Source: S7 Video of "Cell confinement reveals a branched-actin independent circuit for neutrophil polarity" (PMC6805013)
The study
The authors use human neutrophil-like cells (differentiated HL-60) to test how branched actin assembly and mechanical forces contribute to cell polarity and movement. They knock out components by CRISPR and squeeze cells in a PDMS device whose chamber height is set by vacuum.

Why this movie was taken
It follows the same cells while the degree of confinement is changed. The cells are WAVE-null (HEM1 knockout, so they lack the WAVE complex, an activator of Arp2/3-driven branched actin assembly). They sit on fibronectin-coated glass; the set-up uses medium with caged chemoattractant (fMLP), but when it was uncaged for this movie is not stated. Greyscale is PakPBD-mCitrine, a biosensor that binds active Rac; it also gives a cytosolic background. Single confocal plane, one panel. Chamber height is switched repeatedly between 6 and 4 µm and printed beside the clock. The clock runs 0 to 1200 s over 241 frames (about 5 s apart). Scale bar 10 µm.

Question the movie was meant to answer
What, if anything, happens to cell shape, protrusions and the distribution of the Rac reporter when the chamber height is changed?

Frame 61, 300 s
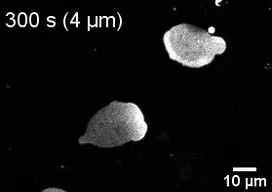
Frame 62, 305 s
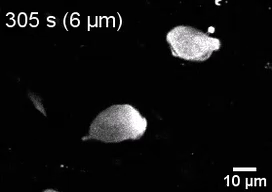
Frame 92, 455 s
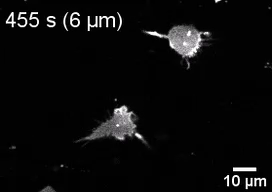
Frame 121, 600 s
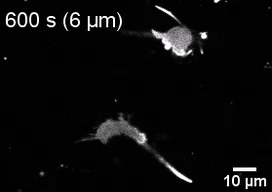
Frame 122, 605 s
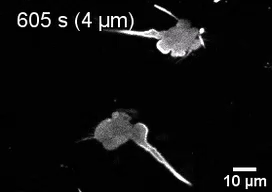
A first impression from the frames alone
Chamber height reversibly switches WAVE-null cells between broad Rac-rich lobes with crawling and Rac-rich spikes without travel. Frames: both cells lose smooth PakPBD-rich fronts within about 25-35 s of release (305-340 s). They stay spiky with little net travel until 600 s, then rebuild broad Rac-rich fronts within about 30 s of squeezing (605-635 s). Established: WAVE is the main Rac-to-Arp2/3 route at a neutrophil front. Inference: confinement supplies something that branched actin normally supplies, such as pressure-driven protrusion, stretched membrane or surface contact. The speed argues against new gene expression. Limits: one cycle, two cells, no actin channel.

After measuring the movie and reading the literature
Squeezing flips branched-actin-deficient cells from spikes to lobes
In two of two neutrophil-like cells lacking a main activator of branched actin, smooth broad lobes at 4 µm gave way to spikes within about 20 s of release to 6 µm and returned within about 30 s of re-squeezing, which the source paper already reports from this very movie.

Cells without the WAVE complex cannot make a normal sheet-like front, and on open glass they throw out Rac-rich fingers. Does chamber height flip them between fingers and lobes, and back?

For shape, yes, in two of two cells over the one cycle filmed. After release from 4 to 6 µm both lost about half their in-plane area by 325 s, showed spikes by 310-320 s and stayed spiky until 600 s. After re-squeezing, area was back within 5-10 s and broad lobes stood by 635 s. Part of the area change is plain geometry.

The rest of the first reading is weaker. Release slowed net travel in one of two cells; the upper cell was near-stationary before release too. Rac polarity fell and returned for good in one of two cells, and even there it had dropped before release. The number of Rac peaks went one-many-one in neither cell. The lower cell also began to push into a spike 10-15 s before the chamber came down. Height therefore controls outline more firmly than it controls Rac or movement.

No other movie opened cycles the height. The association of height with shape does recur: weakly confined WAVE-null cells are spiky and strongly confined ones smooth, with wild-type cells single-fronted in both; 5 µm gives a mixture; unconfined cells are spiky.

The favoured cause, untested in this movie, is that flattening allows contractile, pressure-driven lobes that bypass WAVE. The paper supports it: membrane runs ahead of actin cortex, and ROCK inhibition leaves confined WAVE-null cells with fingers, though still with some polarity. The authors also model membrane bending.

The paper states the finding outright and cites this video, with population data for strong and weak confinement. It is not new.

One side detail was not found in what was read: in both cells the first rebuilt front lay within 11 degrees of the longest spike. By chance that would happen with probability 0.15 and 0.18, the spikes were picked afterwards, and the lower cell's front swung back within about 100 s, having turned no more than it does at constant height. Only part of the spike was filled. Blebs growing along filopodia-like protrusions are known in transformed macrophages. With two events this is a weak lead.

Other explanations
1. Optical/geometric artefact alone (thinner cells spread in plane; spikes leave the focal plane). FOR: single plane; the long spike of cell 2 fades and reappears; about half the area change may be geometry. AGAINST: smooth edge becomes spiky, spikes grow for minutes, and S6 and S4 Fig show the same in separate cells. A membrane marker would settle it and does not exist here. About 0.05 alone; contributes to area and brightness.
2. Passive flattening pushes cytoplasm outward first. FOR: area back within 5-10 s. AGAINST: lobes then persist and move for minutes. Contributor, about 0.5.
3. Membrane bending turns fingers to sheets in a narrow gap. FOR: authors' simulation and theory. AGAINST: their model omits myosin, which is required. Contributor, about 0.3.
4. Stretch or curvature sensing focuses Rac. FOR: hypotonic cells polarise Rac while spiky (text). AGAINST: Rac focusing is inconsistent between the two cells here. Contributor, about 0.3.
5. fMLP uncaging coincided with a switch. FOR: timing unstated; uncaging raises polarity in wild type (S3 Fig). AGAINST: shape switches in both directions at the labels. About 0.03.

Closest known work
PMC6805013 (opened; source): same movie, same claim, so nothing is left as new in the main finding; it does not plot S7 in the parts read.
PMC3782453 (opened in part): in Theileria-transformed macrophages, blebs expand along filopodia-like protrusions from base outward. Same as the spike-to-lobe detail in kind; differs in cell, matrigel, no height change, no Rac reporter. It leaves as possibly new only the spike biasing the front on compression.
PMC4328143 (opened in part): reversible switch to stable-bleb form by biochemical or physical stimuli in zebrafish progenitors; not WAVE-null, no height cycling seen in the passages read.
PMC5051935 (opened in part): Dictyostelium in channels 1.7-3.8 µm high; height, gradient and myosin II set blebs versus pseudopods; fixed heights.
PMC5532237 (abstract only): Dictyostelium blebs prefer concave regions.

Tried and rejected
Splice or repeated frames: none. Cell 1 solidity after 605 s first included clock text; redone with masking, with some residue to about frame 128. Cell 1 tracked in only 51 of 114 frames after 635 s, so only 635-845 s is used. Rac peak number as a switch: rejected, reverses in 0 of 2 cells. Travel as a switch: 1 of 2. Old front direction abandoned because of the squeeze: rejected for cell 2, within its normal turning. Whole spike inflates into the lobe: rejected by overlap.
Not possible here: repeat cycles, wild-type height cycling, membrane, actin or myosin readout.

